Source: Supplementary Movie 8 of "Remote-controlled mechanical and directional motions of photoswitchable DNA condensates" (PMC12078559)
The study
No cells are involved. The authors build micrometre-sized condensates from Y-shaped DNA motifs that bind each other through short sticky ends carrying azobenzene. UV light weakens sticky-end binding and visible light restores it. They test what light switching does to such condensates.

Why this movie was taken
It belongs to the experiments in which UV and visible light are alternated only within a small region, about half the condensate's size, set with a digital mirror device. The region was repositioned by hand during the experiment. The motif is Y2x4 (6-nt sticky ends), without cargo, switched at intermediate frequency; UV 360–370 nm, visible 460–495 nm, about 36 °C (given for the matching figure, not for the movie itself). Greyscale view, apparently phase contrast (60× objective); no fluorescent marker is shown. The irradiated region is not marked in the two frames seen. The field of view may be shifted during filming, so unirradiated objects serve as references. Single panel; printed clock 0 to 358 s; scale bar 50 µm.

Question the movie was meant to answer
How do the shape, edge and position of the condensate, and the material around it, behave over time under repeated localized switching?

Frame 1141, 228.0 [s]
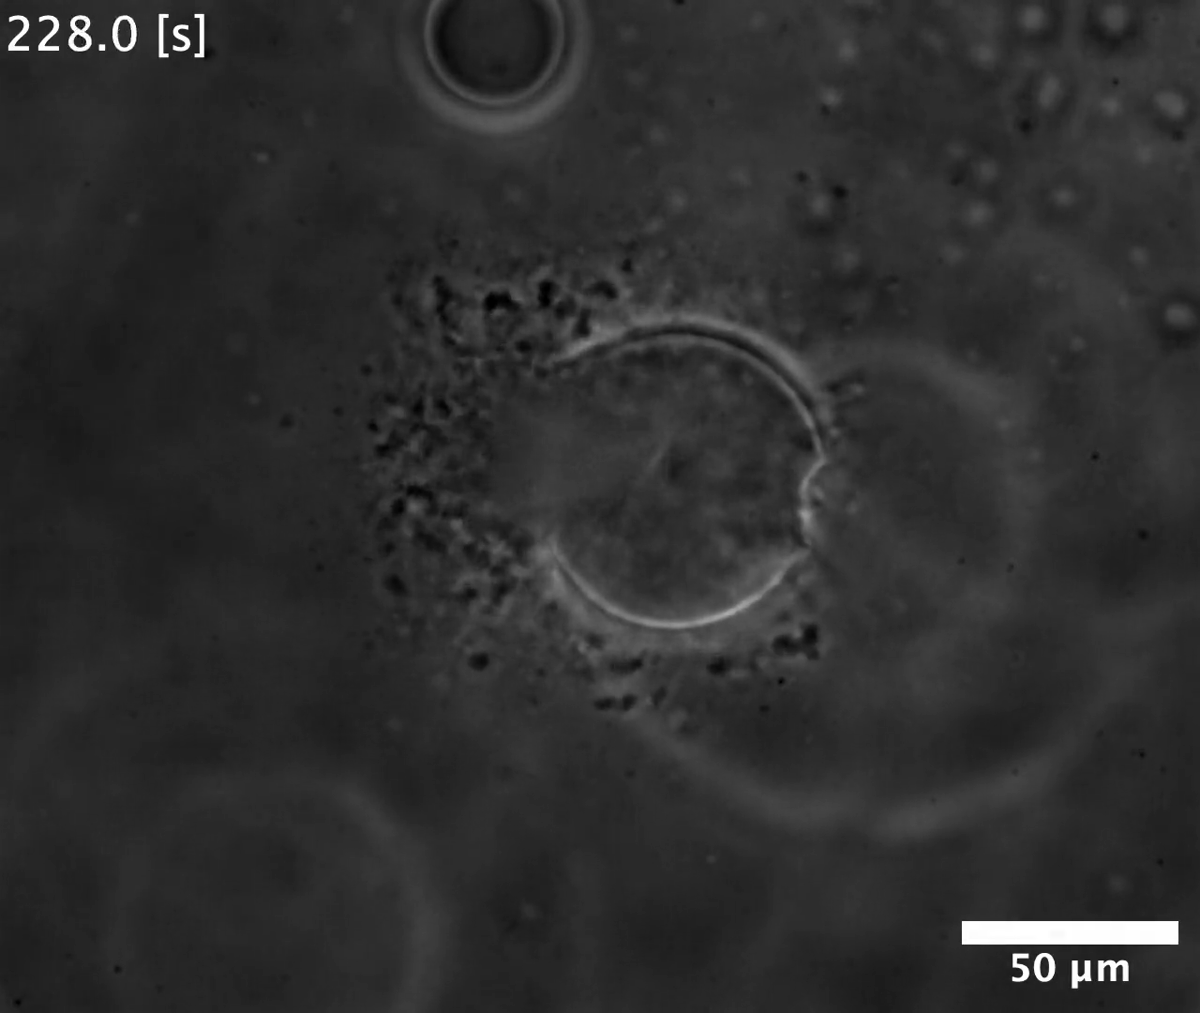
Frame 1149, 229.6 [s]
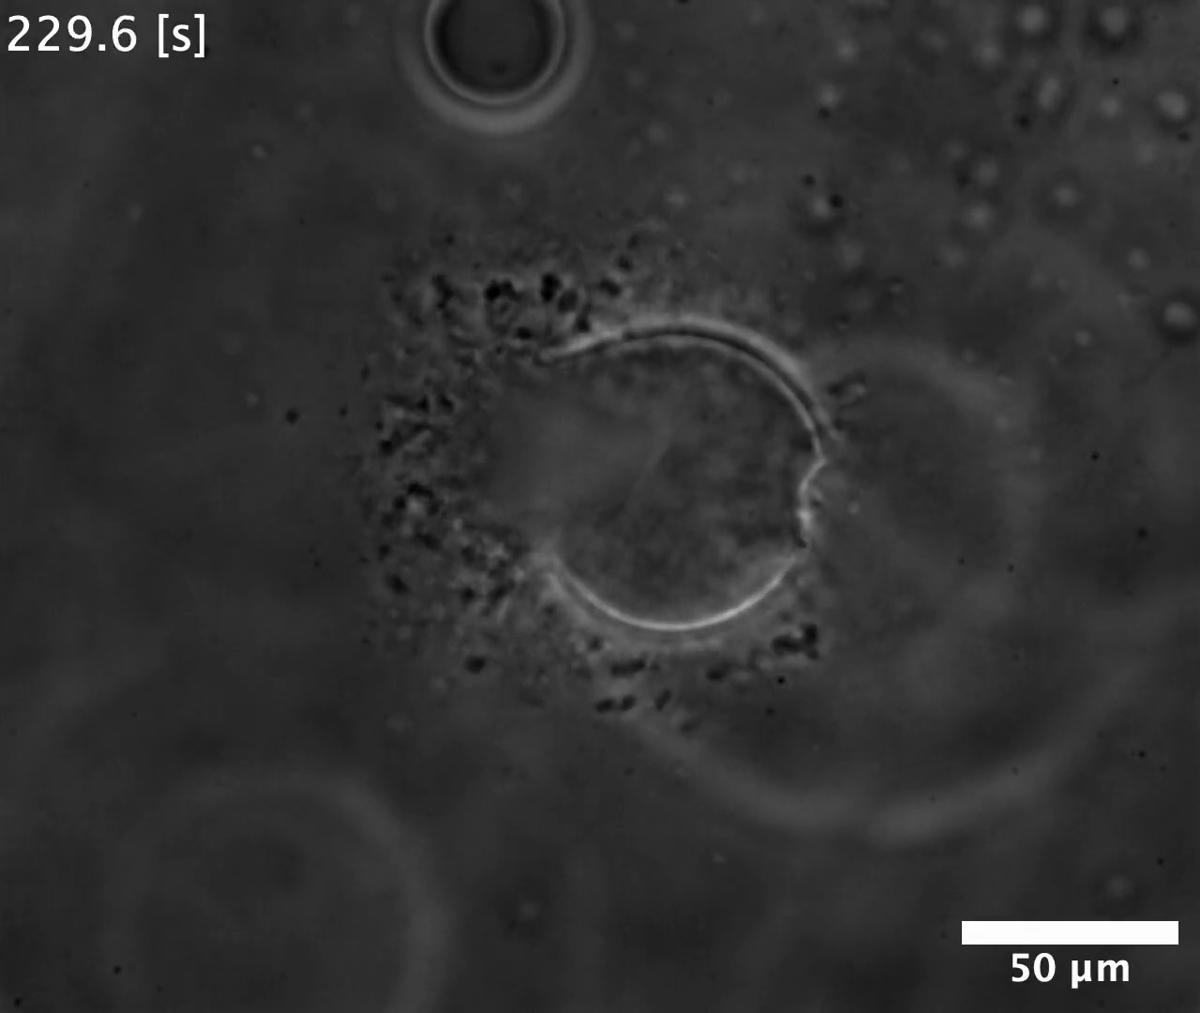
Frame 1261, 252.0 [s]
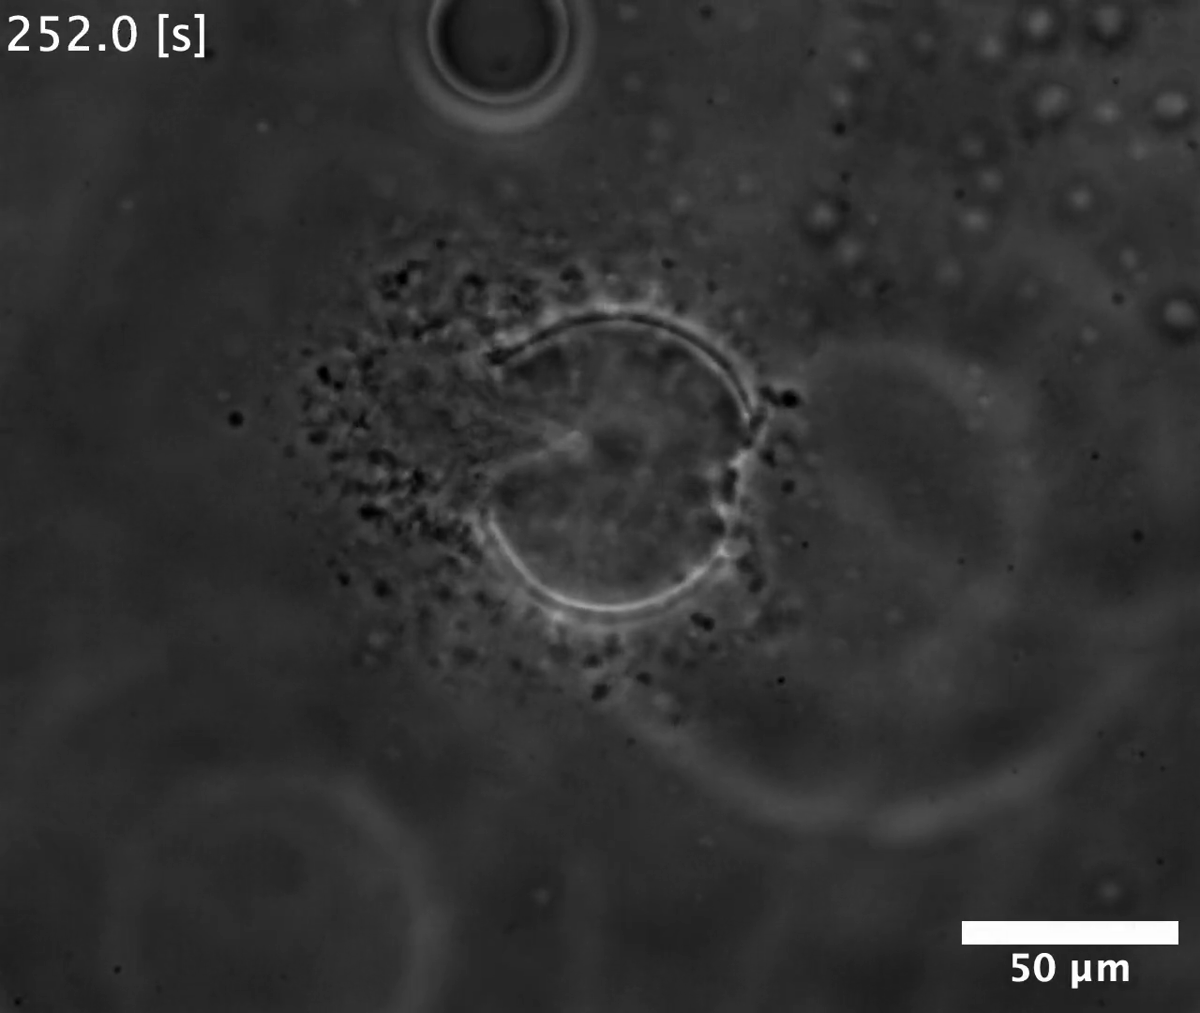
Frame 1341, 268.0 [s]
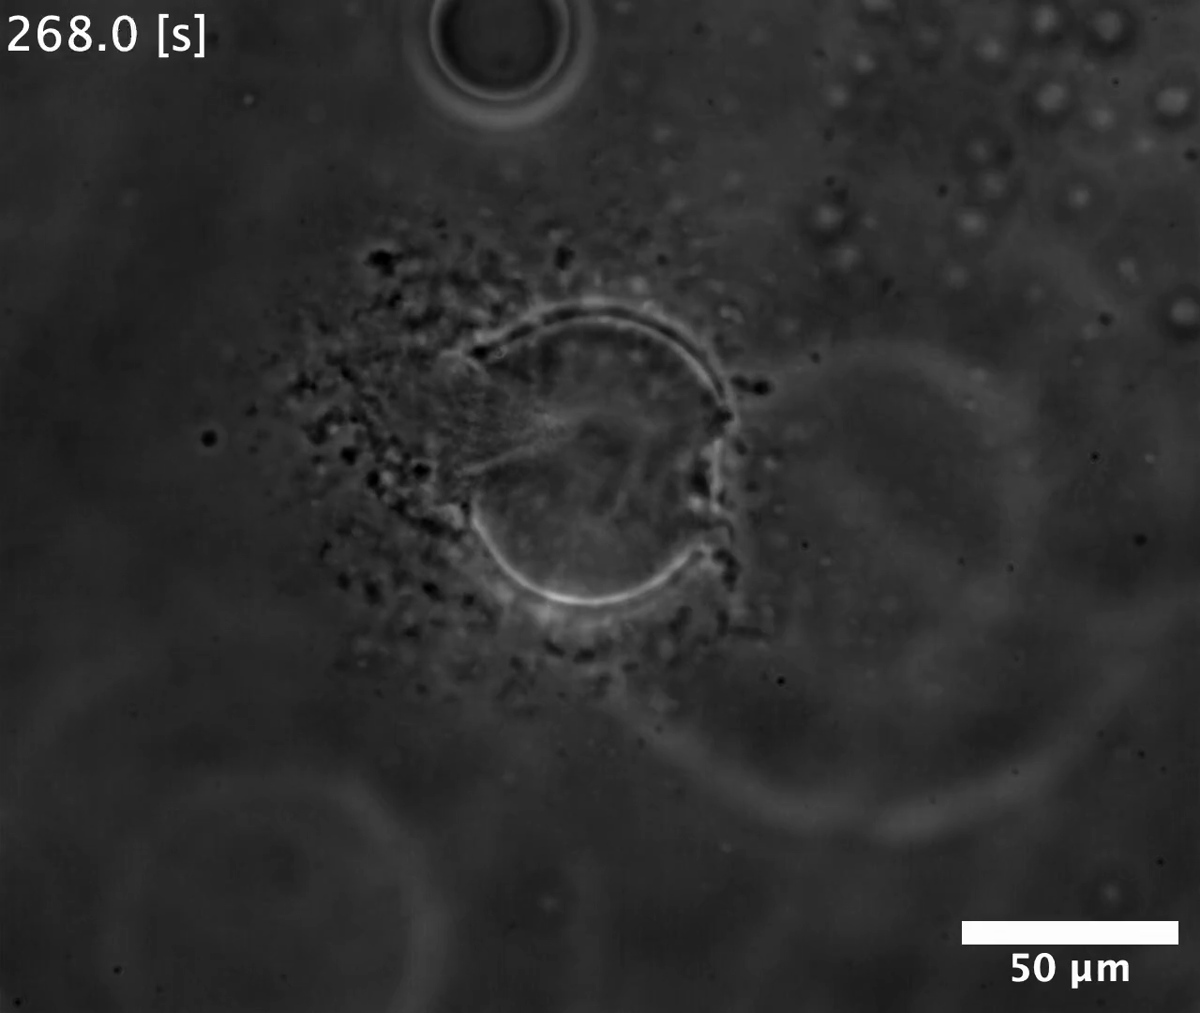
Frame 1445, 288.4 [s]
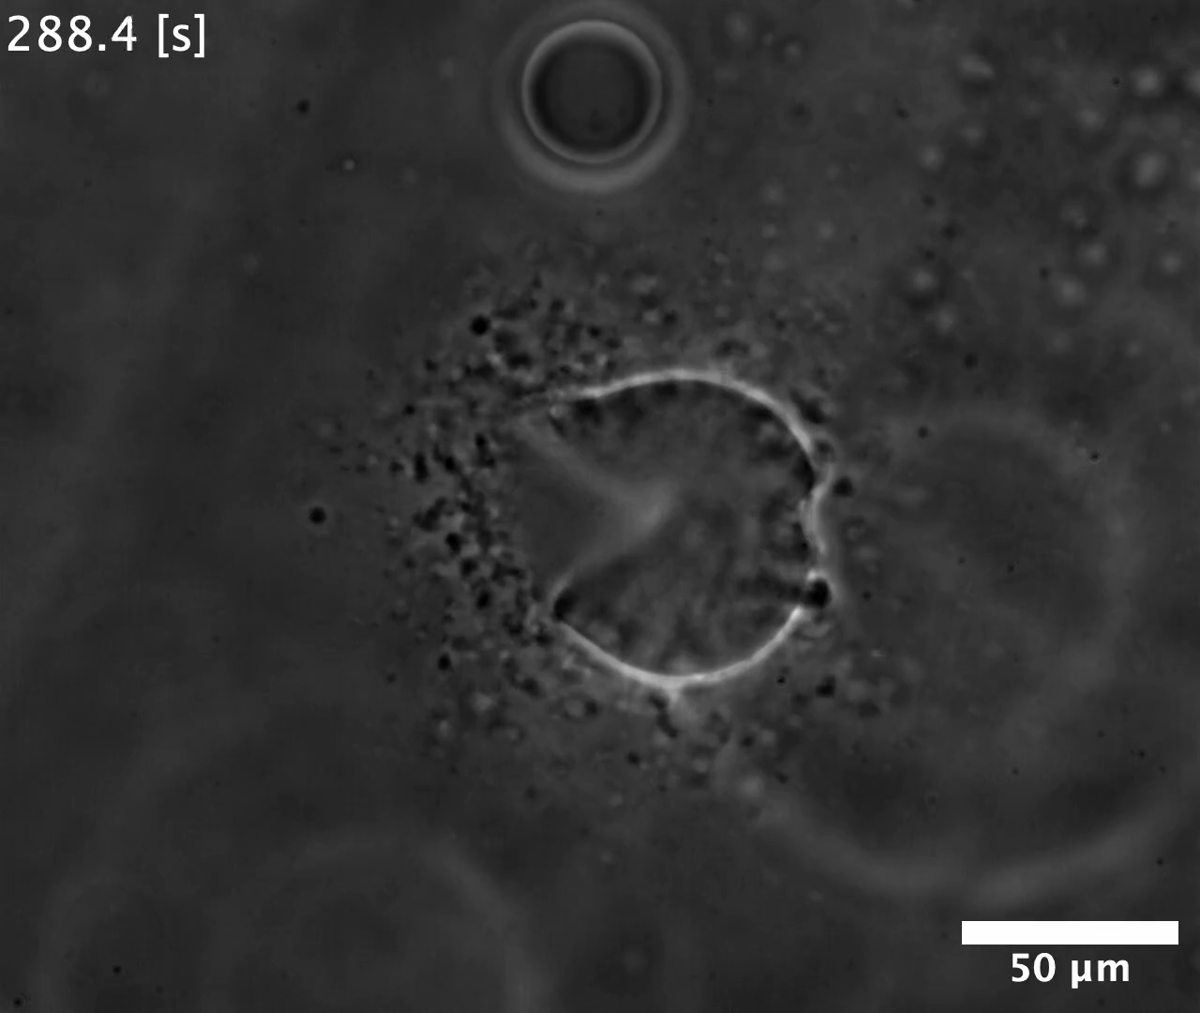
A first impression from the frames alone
A particle ahead of the condensate moves forward during closure and has a net travel similar to the body's. Seen: a lone dark particle, well ahead of the grain cloud, moves forward as the mouth closes and partly back as it opens. Reading the contact sheets against the neighbouring droplet, it ends roughly 50 µm further forward between 228 and 358 s, while the rear rim moves roughly 40 µm (coarse estimates). Inference: if the body advanced mainly by pulling itself toward recondensing grains, free objects ahead should stay put or be drawn back toward the mouth. Net forward transport fits solution pumped ahead of the body, or a co-moving gel-like cloud that holds the particle. A non-reciprocal flow driven by asymmetric dissolution and recondensation has not been separated from propulsion here and could be its cause.

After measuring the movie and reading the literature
Particle ahead of a light-driven droplet moves forward
In one movie, each of 13 visible-light pulses that re-formed the dissolved front of a DNA droplet carried a loose particle ahead of it away from the droplet's mouth, in step with the droplet, instead of drawing it in; what carries it, flowing liquid or a loose DNA cloud, is untested.

The decisive test, inert beads around a condensate with the lit zone recorded, does not exist in this material, and one substitute came out against a broad current: image windows just ahead of the particle hardly move. The claim is therefore kept to one particle in one movie, with partial support from a second.

A DNA condensate lit by alternating UV and visible light at its front opens and closes like a mouth and creeps forward. The authors say recondensing material flows back to the lit zone and pulls the body, and leave open why it is not instead dragged toward the denser body. If body and free objects all converge on the lit zone, an object ahead should be drawn back under visible light.

With the neighbouring droplet as reference, a lone dark particle was followed from 228 to 358 s. It went 32 µm forward while the rear rim went 41 µm; the first reader's 50 µm was too large. Stray light gives pulse times. The particle moved forward after 13 of 13 visible pulses and back after 6 of 7 UV pulses. Particle and rim velocities correlate at 0.80 without measurable lag. The glow lies over the mouth, behind the particle, so the particle leaves the lit zone as the body approaches it.

Simple pull-in on the axis is thus contradicted. Plain drag is disfavoured, since the particle keeps pace although Stokes flow would give it about half the body's speed (my estimate). Two readings remain. A forward current carrying everything is favoured by the averaged motion map, which reaches about 100 µm ahead, and by a separate speck that also moved forward. A loose gel-like cloud holding the particle is favoured by the still windows ahead and the slower ones beside it. I put these at 45% and 35%. The cause of any current is unknown; a link to the rolling the authors mention is inference.

In Movie 10, material ahead moved forward after the first 8 of 8 visible pulses, two of them with drifting controls, but after none of the 5 later ones, and UV reversal did not repeat. Movie 7, the push mode, shows no such flow in a weak test.

The paper plots the body's own steps per light interval (Supplementary Fig. 11; Fig. 7), in line with the rim here, but tracks nothing ahead. Its model has no surrounding fluid (Fig. 8). The nearest opened outside paper moves DNA droplets by bursting vacuoles, with jets opposing the motion.

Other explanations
1. Co-moving, loosely gelled cloud that holds the particle (about 35%). For: zero lag, slope near 1; particle close to the cloud edge late on; still windows just ahead of it. Against: the farther speck also moves; grain displacements differ, though dense-cloud links are unreliable. Not excluded.
2. Ordinary drag by the moving body (about 12%). Against: unbounded Stokes flow at this distance gives roughly half the body speed, less near walls (my estimate), but stroke ratio is near 1. Front-back asymmetry of the map supports this but may be inflated by static features behind. The ratio is not above 1 in 5 of 13 pulses.
3. Simple pull-in of body and free objects to the lit zone (about 3%). Contradicted on the axis by 13 of 13 visible pulses; lateral grains do lean toward the axis, so sideways convergence may coexist.
4. Stage, focus or tracking artefact (about 5%). Far-field windows in the same frames are near zero. The particle's contrast rises at 228-236 s, so its depth or the focus changed; the track before 228 s is not used.

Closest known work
PMC12078559 (source, opened): same movie; body steps per light interval plotted; nothing measured ahead.
PMC10275875 (opened), nearest outside paper: DNA nanostar droplets moved by bursting vacuoles, explained as a jet that sends the droplet the opposite way. Same: DNA liquid droplet set in motion. Different: enzyme, not light; inferred jet opposes droplet motion, whereas here material ahead moves with the droplet.
PMC11223496 (abstract only, not opened): reaction-driven diffusiophoresis of condensates. PMC13538562 (abstract only, not opened): switchable pusher/puller swimmers.
Left as new: the light-locked forward motion of a free object ahead during pull-swimming.

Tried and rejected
Missing test that cannot be run: inert beads at several heights with the lit zone recorded. Flow just ahead of the particle: not found. UV reversal in Movie 10: not reproduced. Late Movie 10 visible pulses: no forward flow in 5 of 5. Lead-lag order: zero lag at 0.6 s, no leader named. UV pulse at frame 1738: particle went forward, against the pattern. Droplet template before frame 361: poor match, excluded. Rim chain scores compare successive frames only; overlays were checked by eye. Dense-cloud links unreliable. Lower-left dark specks are sensor dust. A third off-axis speck with 15 µm sideways motion may be mislinked; not used. OpenCV call failed. Literature search was short.

